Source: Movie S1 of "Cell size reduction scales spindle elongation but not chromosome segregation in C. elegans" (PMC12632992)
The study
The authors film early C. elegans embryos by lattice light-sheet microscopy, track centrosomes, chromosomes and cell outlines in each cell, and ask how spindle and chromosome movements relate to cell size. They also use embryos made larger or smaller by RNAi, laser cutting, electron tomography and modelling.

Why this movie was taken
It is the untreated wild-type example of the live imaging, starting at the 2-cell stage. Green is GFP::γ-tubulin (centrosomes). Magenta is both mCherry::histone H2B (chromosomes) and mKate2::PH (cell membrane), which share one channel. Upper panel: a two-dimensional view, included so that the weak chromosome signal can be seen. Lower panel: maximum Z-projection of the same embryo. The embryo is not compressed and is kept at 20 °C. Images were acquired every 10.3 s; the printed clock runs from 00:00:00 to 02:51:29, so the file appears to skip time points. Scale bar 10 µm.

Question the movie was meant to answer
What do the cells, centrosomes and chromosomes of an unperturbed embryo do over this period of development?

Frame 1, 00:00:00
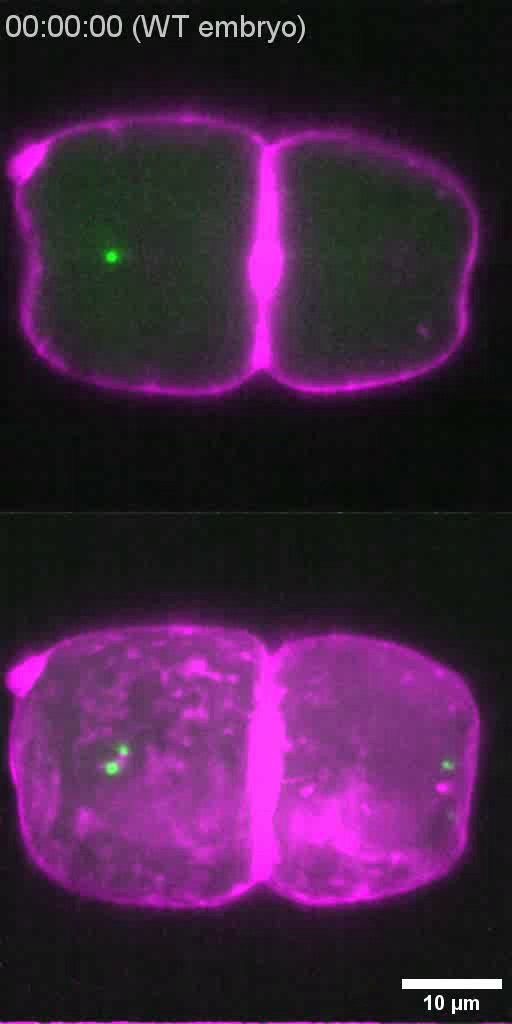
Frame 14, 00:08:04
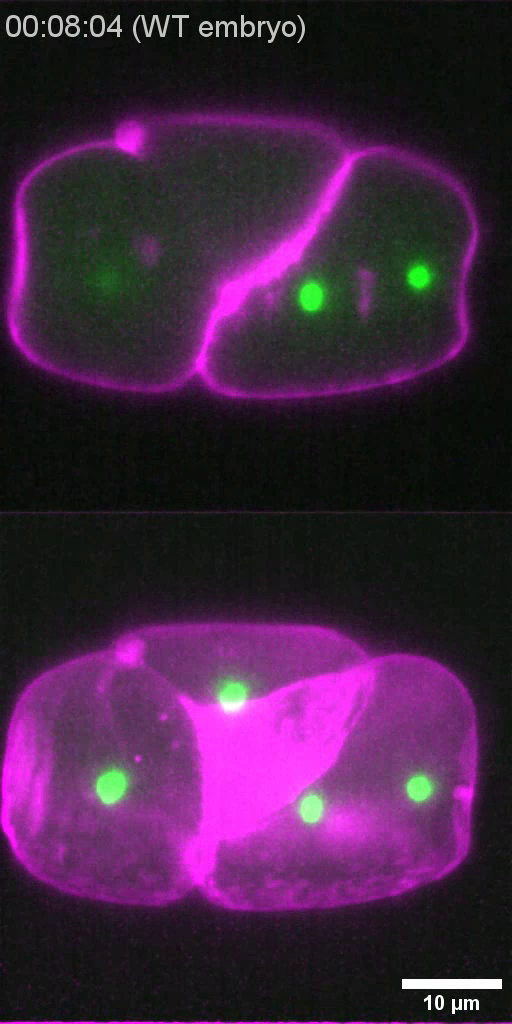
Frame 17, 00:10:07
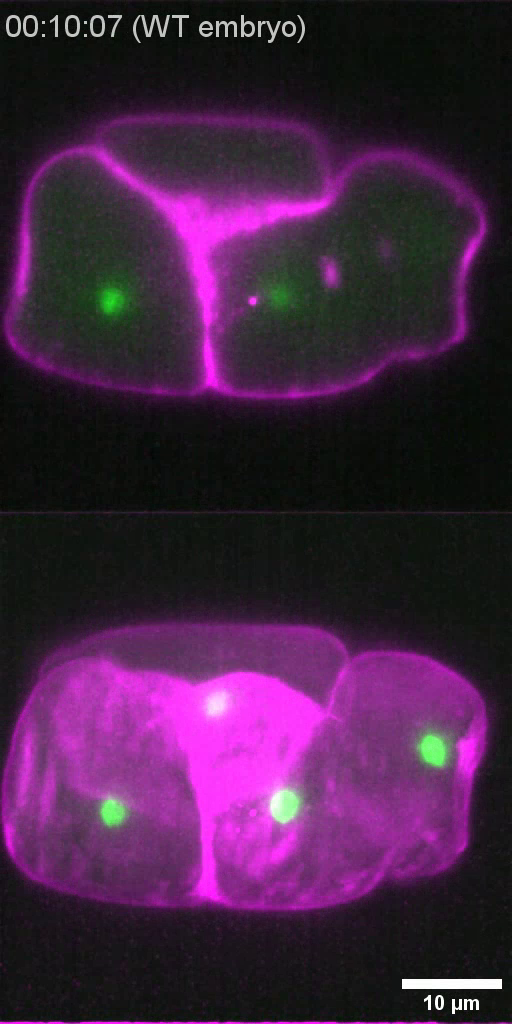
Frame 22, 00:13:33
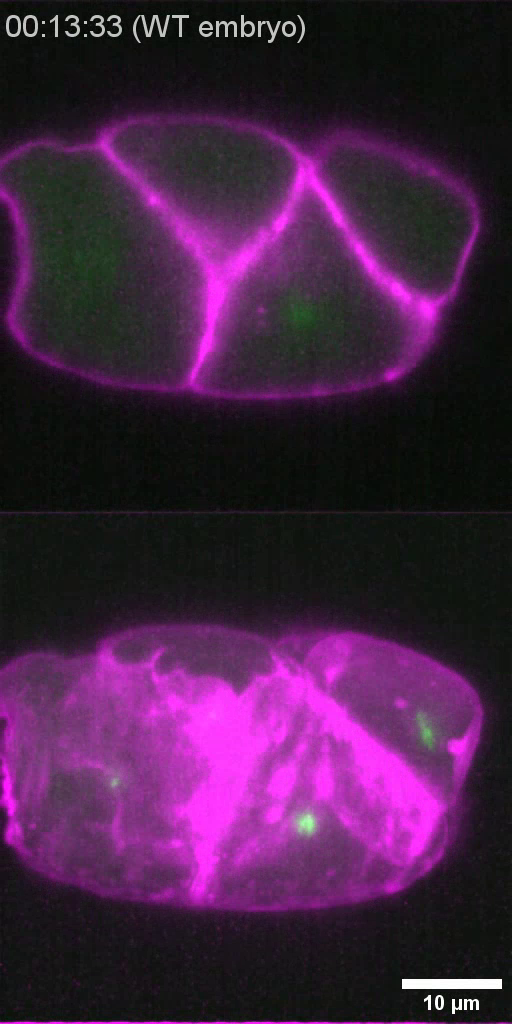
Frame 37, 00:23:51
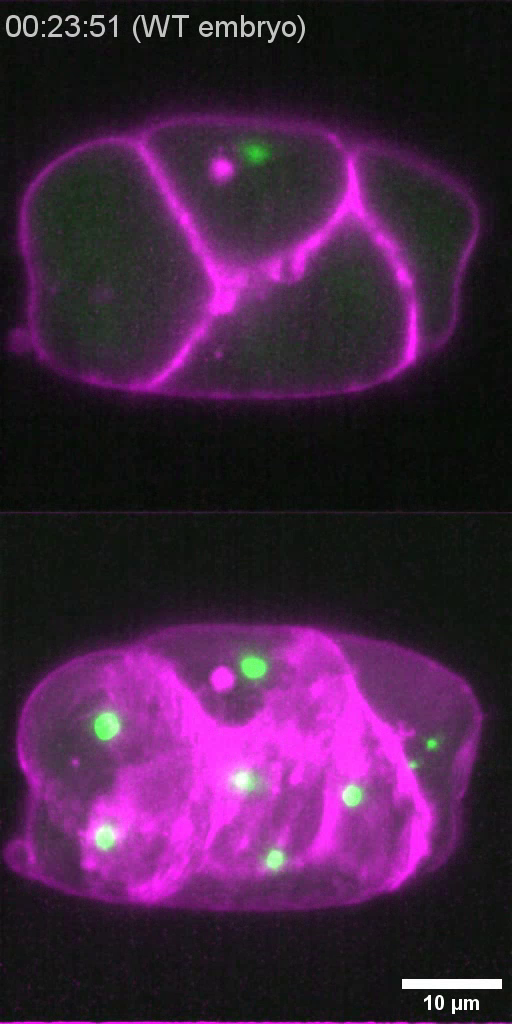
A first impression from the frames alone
A membrane or chromatin body leaves the old division site and moves toward P1's anterior centrosome. Seen: the AB–P1 contact carries a central swelling at 0:00 and 3:56. At 8:04 a small body in the membrane/H2B channel lies just inside P1 beside that swelling, about 4 µm from the anterior γ-tubulin focus. By 8:45 and 10:07 it is a compact punctum about 2.8 µm from the focus, on the side away from the metaphase plate. A fainter punctum remains in EMS at 13:33. Known from other work: midbody remnants in early C. elegans embryos can be released and taken up by neighbouring cells. Inference: this is the first-division midbody remnant, or membrane from the cytokinesis site, internalised by P1 and perhaps carried on astral microtubules by dynein. The notes mention the swelling but not this inward movement. A stray chromosome fragment is the main alternative, because H2B and PH share a channel.

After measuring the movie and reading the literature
Membrane-like specks beside P1's front centrosome
In three two-cell worm embryos (one normal, two RNAi-treated), small specks, probably membrane, appear in the dividing posterior cell between the old division site and its front centrosome; in the normal one, the only one tracked, most of the apparent approach came from the centrosome moving toward the speck.

What cannot be tested here comes first: there is no midbody marker, histone and membrane share a channel, and the movie shows one slice every 41 s. The nature of the specks and the force on them are therefore inference.

In the two-cell worm embryo the posterior cell P1 sets up its spindle with one centrosome facing its sister, AB, near the remains of the first division. The first reader saw a body leave that site and travel to the centrosome.

Specks are there. In the wild type, from 7:22 to 10:07, they lie in P1 between the contact and the anterior centrosome: at least four at first, one bright compact punctum at the end. Specks beside this centrosome occur in 3 of 3 embryos, two of them RNAi-treated, and several at once in 2 of 3; ani-2 shows one compact speck. A red spot near the pole at frame 8 and early spots in ani-2 blur the onset, and AB-side spots in both RNAi embryos mean they are not shown to be exclusive to P1.

The journey is not confirmed. In the one embryo tracked, distance to the pole falls from 4.26 to 2.11 um between 8:04 and 9:26 while the speck's position along the embryo stays put and the centrosome moves 2.3 um toward it. The contact then recedes, leaving the speck apart from it in this slice. Its identity in later EMS frames is unproven.

Two published processes fit. The first midbody remnant is always inherited by P1, then EMS (PMC6983721), after release and phagocytosis (PMC5087666). And microtubule pulling draws membrane toward centrosomes in one-cell embryos (PMC2924899). Several specks, a jagged contact and posterior spikes seen by eye favour pulled membrane. The compact body, its start before anaphase, its anterior place and the single ani-2 speck favour the remnant. A roughness measurement showed no P1/AB difference where it ran. I give pulled membrane about 45% and the remnant about 35%; both may be present. A chromosome fragment is unlikely but not excluded.

The source text searched, all four figures and the supplement text read do not report the specks; its segmentation filters out small detached objects. This is most likely another instance of a known process. What may be new is small: several specks beside P1's anterior pole in 2 of 3 embryos, cause untested.

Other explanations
1. First-division midbody remnant, 35%. For: always inherited by P1 and later by EMS (PMC6983721); starts at the central swelling, becomes compact; single compact speck in ani-2. Against: several specks at once in 2 of 3 embryos. Untested: midbody marker.
2. Unrelated vesicles, or a tilting contact crossing one slice, about 12%. For: single slice, 41 s steps, 255-to-97 intensity drop, AB-side spots in both RNAi embryos. Against: place repeats in 3 of 3.
3. Chromosome fragment, about 5%. Against: compact metaphase plate, frame 17 punctum brighter than chromatids, recurrence in 3 of 3. Untested: H2B and PH share a channel.
4. Other or noise, about 3%. Some weak fixed-position hits, (151,250), (307,295), are probably fixed pattern and were set aside.
Dynein transport of the body to the pole is a mechanism, not a separate object: the only track (1 embryo) does not support it, since the centrosome closes most of the distance; it is not excluded.

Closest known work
Nearest: PMC6983721 (opened). The first midbody remnant is always inherited by P1, then EMS, shown with AIR-2, NMY-2 and ZEN-4. Same: a body from the AB-P1 division site ending in P1/EMS. Differs: marker-identified; the passages read do not describe several specks or the position relative to the P1 centrosome.
PMC5087666 (opened): P0 midbody released and phagocytosed by a daughter cell; differs in markers and focus on degradation. It cites Green 2013, Ou 2014, Singh and Pohl 2014 (not opened), which may already show this.
PMC2924899 (opened): PH-labelled invaginations toward spindle poles, also in untreated embryos. Differs: one-cell embryo, posterior-enriched, seconds-long, none at metaphase.
PMC4978527 (abstract only): membrane invagination linked to a centrosome in ascidian epidermis.
Left as new: only several specks beside the anterior P1 pole in 2 of 3 embryos, cause untested.

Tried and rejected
Contour roughness of the P1 and AB faces failed for all wild-type and ani-2 frames (flood-fill seeds missed); where it ran, in c27d9.1, P1 was 0.92-1.42 px and AB 0.96-1.47 px, no difference. This counts mildly against a rougher P1 face, though it had no positive control. Spot counts on the two sides of the contact were not compared formally, because hits also arise in gaps of saturated membrane and AB-side spots exist. The Z-projection is saturated near the contact, so depth was not recovered before frame 17. First script failed on import. No repeated frames among 1-24; frames are 41 s apart after frame 3.

